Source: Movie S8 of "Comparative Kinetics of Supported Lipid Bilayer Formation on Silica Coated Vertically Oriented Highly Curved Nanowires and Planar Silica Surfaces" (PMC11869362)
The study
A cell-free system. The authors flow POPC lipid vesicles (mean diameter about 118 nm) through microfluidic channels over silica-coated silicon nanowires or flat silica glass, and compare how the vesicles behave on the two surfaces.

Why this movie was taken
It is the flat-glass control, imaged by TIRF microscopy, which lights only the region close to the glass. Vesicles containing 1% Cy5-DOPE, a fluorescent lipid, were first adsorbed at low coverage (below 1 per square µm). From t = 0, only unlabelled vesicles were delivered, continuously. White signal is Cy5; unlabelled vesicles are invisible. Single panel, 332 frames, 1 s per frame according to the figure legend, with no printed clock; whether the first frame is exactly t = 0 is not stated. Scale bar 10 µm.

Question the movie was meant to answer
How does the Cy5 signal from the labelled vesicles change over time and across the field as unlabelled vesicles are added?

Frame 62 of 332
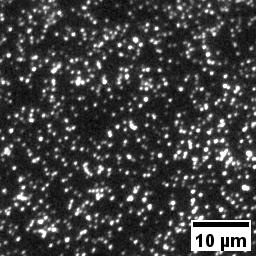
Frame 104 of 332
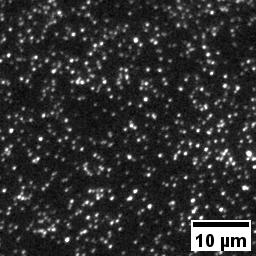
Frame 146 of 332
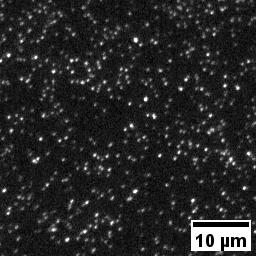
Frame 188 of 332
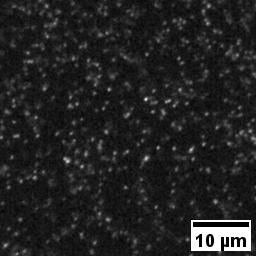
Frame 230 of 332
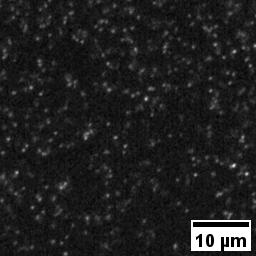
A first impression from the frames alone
Well-separated patches convert within seconds of each other after about 147 s of waiting, then spread and merge. Seen: labelled vesicles keep fixed positions to frame 146. At frame 152 there is haze at the right, in the lower middle and at lower left, with intact spots between. By frame 161 almost the whole field is converted. The earlier notes measured patch growth of about 1 µm per second in radius and 9% to 92% converted area in 8 s. Established: crowding of POPC vesicles on silica can trigger rupture, and bilayer edges can open neighbours. Inference: near-synchronous independent seeds after a long wait imply that unseen coverage reached a narrow threshold everywhere at once. If seeding were rare and random, one front should usually have swept the field first. The alternative is that unlabelled bilayer was already present in patches and the reporters show only the last joining step.

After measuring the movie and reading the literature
Membrane patches start separately within seconds, then merge
In this one movie, lipid bubbles stuck to flat glass keep their places until about frame 146, then open into flat membrane at three separate places within about five seconds, and the patches spread at about 1 µm per second and join up, as the authors already show in their Figure 3b.

In one movie of one flat-glass sample, adsorbed vesicles hold their positions without drift until about frame 146; 39 of 427 tracked spots vanish singly before that, with no sign of released dye, as bleaching would give. Then three interior patches appear: at the right (first detected at frame 148), lower middle (149, from two foci) and upper left (151). All three persist across the cut-offs tried. Further patches at the lower-left and top edges may have entered from outside. The area above the centre is last, at frames 160-161. Converted area rises from 8% at frame 151 to 94% at 159; other settings give 5-17% and 87-96%. Patches grow at about 1 µm/s, near the paper's 1.4 +/- 0.3 µm/s, although the right patch speeds up.

The cause is not shown by these pixels, because the unlabelled vesicles are invisible. Seeding at a constant rate is excluded by calculation: it would have produced hundreds of earlier seeds. That fits crowding-triggered rupture followed by edge-driven spreading, which the source states. Large hidden bilayer sheets are unlikely, since no converted patch precedes frame 148. Small hidden patches, about 1 µm in radius, would often be missed, and neither my zero-radius extrapolation nor my dye-lead test rules them out.

Two parts of the reader's interpretation go too far. 'A threshold everywhere at once' is contradicted as a general rule by S4, where one front crosses the same kind of glass; S7, on nanowires, also shows mainly one front. Several interior patches are therefore seen in 1 of 3 movies. And '147 s of waiting' may not be a waiting time: at the same nominal dilution and flow, S4 converted near 532 s, Figure 2d reads about 6 vesicles per square µm at 150 s against a stated threshold of about 20, and the Methods leave the start of delivery unclear. A difference in delivery or clock is the simplest reading (inference).

The finding is already published. Figure 3b outlines these three patches at t = 152, and the text says patches emerge at random at a critical coverage, then merge and spread. PMC2680641 states the same sequence for liposomes on silica. What remains is bookkeeping: timing, area and growth numbers, and an unexplained onset difference between two single runs. Real, expected and in print.

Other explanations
1. Unlabelled bilayer already present before frame 148. Large connected sheets: about 4%. Small hidden patches: about 8% as the main reason for the apparent synchrony. Evidence against sheets: no coherent converted patch precedes frame 148, and a hidden patch of 2 µm radius would miss every labelled spot with chance 5%, of 3 µm 0.1%. Against my own tests: a hidden patch of 1 µm radius would be missed 48% of the time. The linear extrapolation to zero radius (frames 146.2 and 149.1) is not robust, since the better quadratic fit for the right patch never reaches zero. The dye test is also weak: mobile dye in dark pixels is at baseline (0.5%) until 3 frames before conversion, 0.9% at -2, 4% at -1, 15% at 0 and 22% at +1, but with D = 1.44 µm²/s and a 1 µm/s front even a real sheet would give a lead of only about 1.4 s (D/v², inference).
2. Rare random seeding at a constant rate: below 2%.
3. Fronts entering from outside: likely contributes at the lower-left and top edges, not to the three interior patches.
4. Drift, focus, bleaching or display artefact: below 1%.
5. A shared trigger near frame 146, such as a flow or composition pulse: about 5%, untested.

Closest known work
PMC11869362 (source, opened): the same movie, the same three patches and the same threshold explanation. Left as new: seed timing, area curve, per-patch growth and the onset mismatch.
PMC2680641 (Rupture Pathway of Phosphatidylcholine Liposomes on Silicon Dioxide, 2009; opened at passages): states the same sequence on silica: adsorption, rupture at a critical coverage giving bilayer islands, then growth mainly by edge-induced, self-promoting rupture. Differs: it studies lipid orientation; the passages read show no imaging of separate patches.
PMC9097520 (giant vesicle fusion on glass; abstract opening only; not opened): patch shapes and patch fusion, giant vesicles.
The source's refs 10, 11 and 14, cited for front speed and single-vesicle assays, were not found by the searches and not read.

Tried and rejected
Drift, repeated frames and an intensity step: none. Seeds at labelled-vesicle clusters: correlation of labelled density with arrival time 0.03-0.04; weak, as labelled vesicles are a small minority. Early single-vesicle rupture: around 34 early losses the annulus signal falls by 3-4 grey levels, while 294 front-converted spots give +3.5 (working positive control); a few unbleached dyes could still be missed. Constant-rate seeding: rejected. Constant patch speed: came out against for the right patch. Zero-radius extrapolation: withdrawn as strong evidence. A further apparent seed at x=71, y=199 rests on isolated losses and is not counted. Median speed of 1.67 µm/s from the smoothed map is inflated where fronts meet.

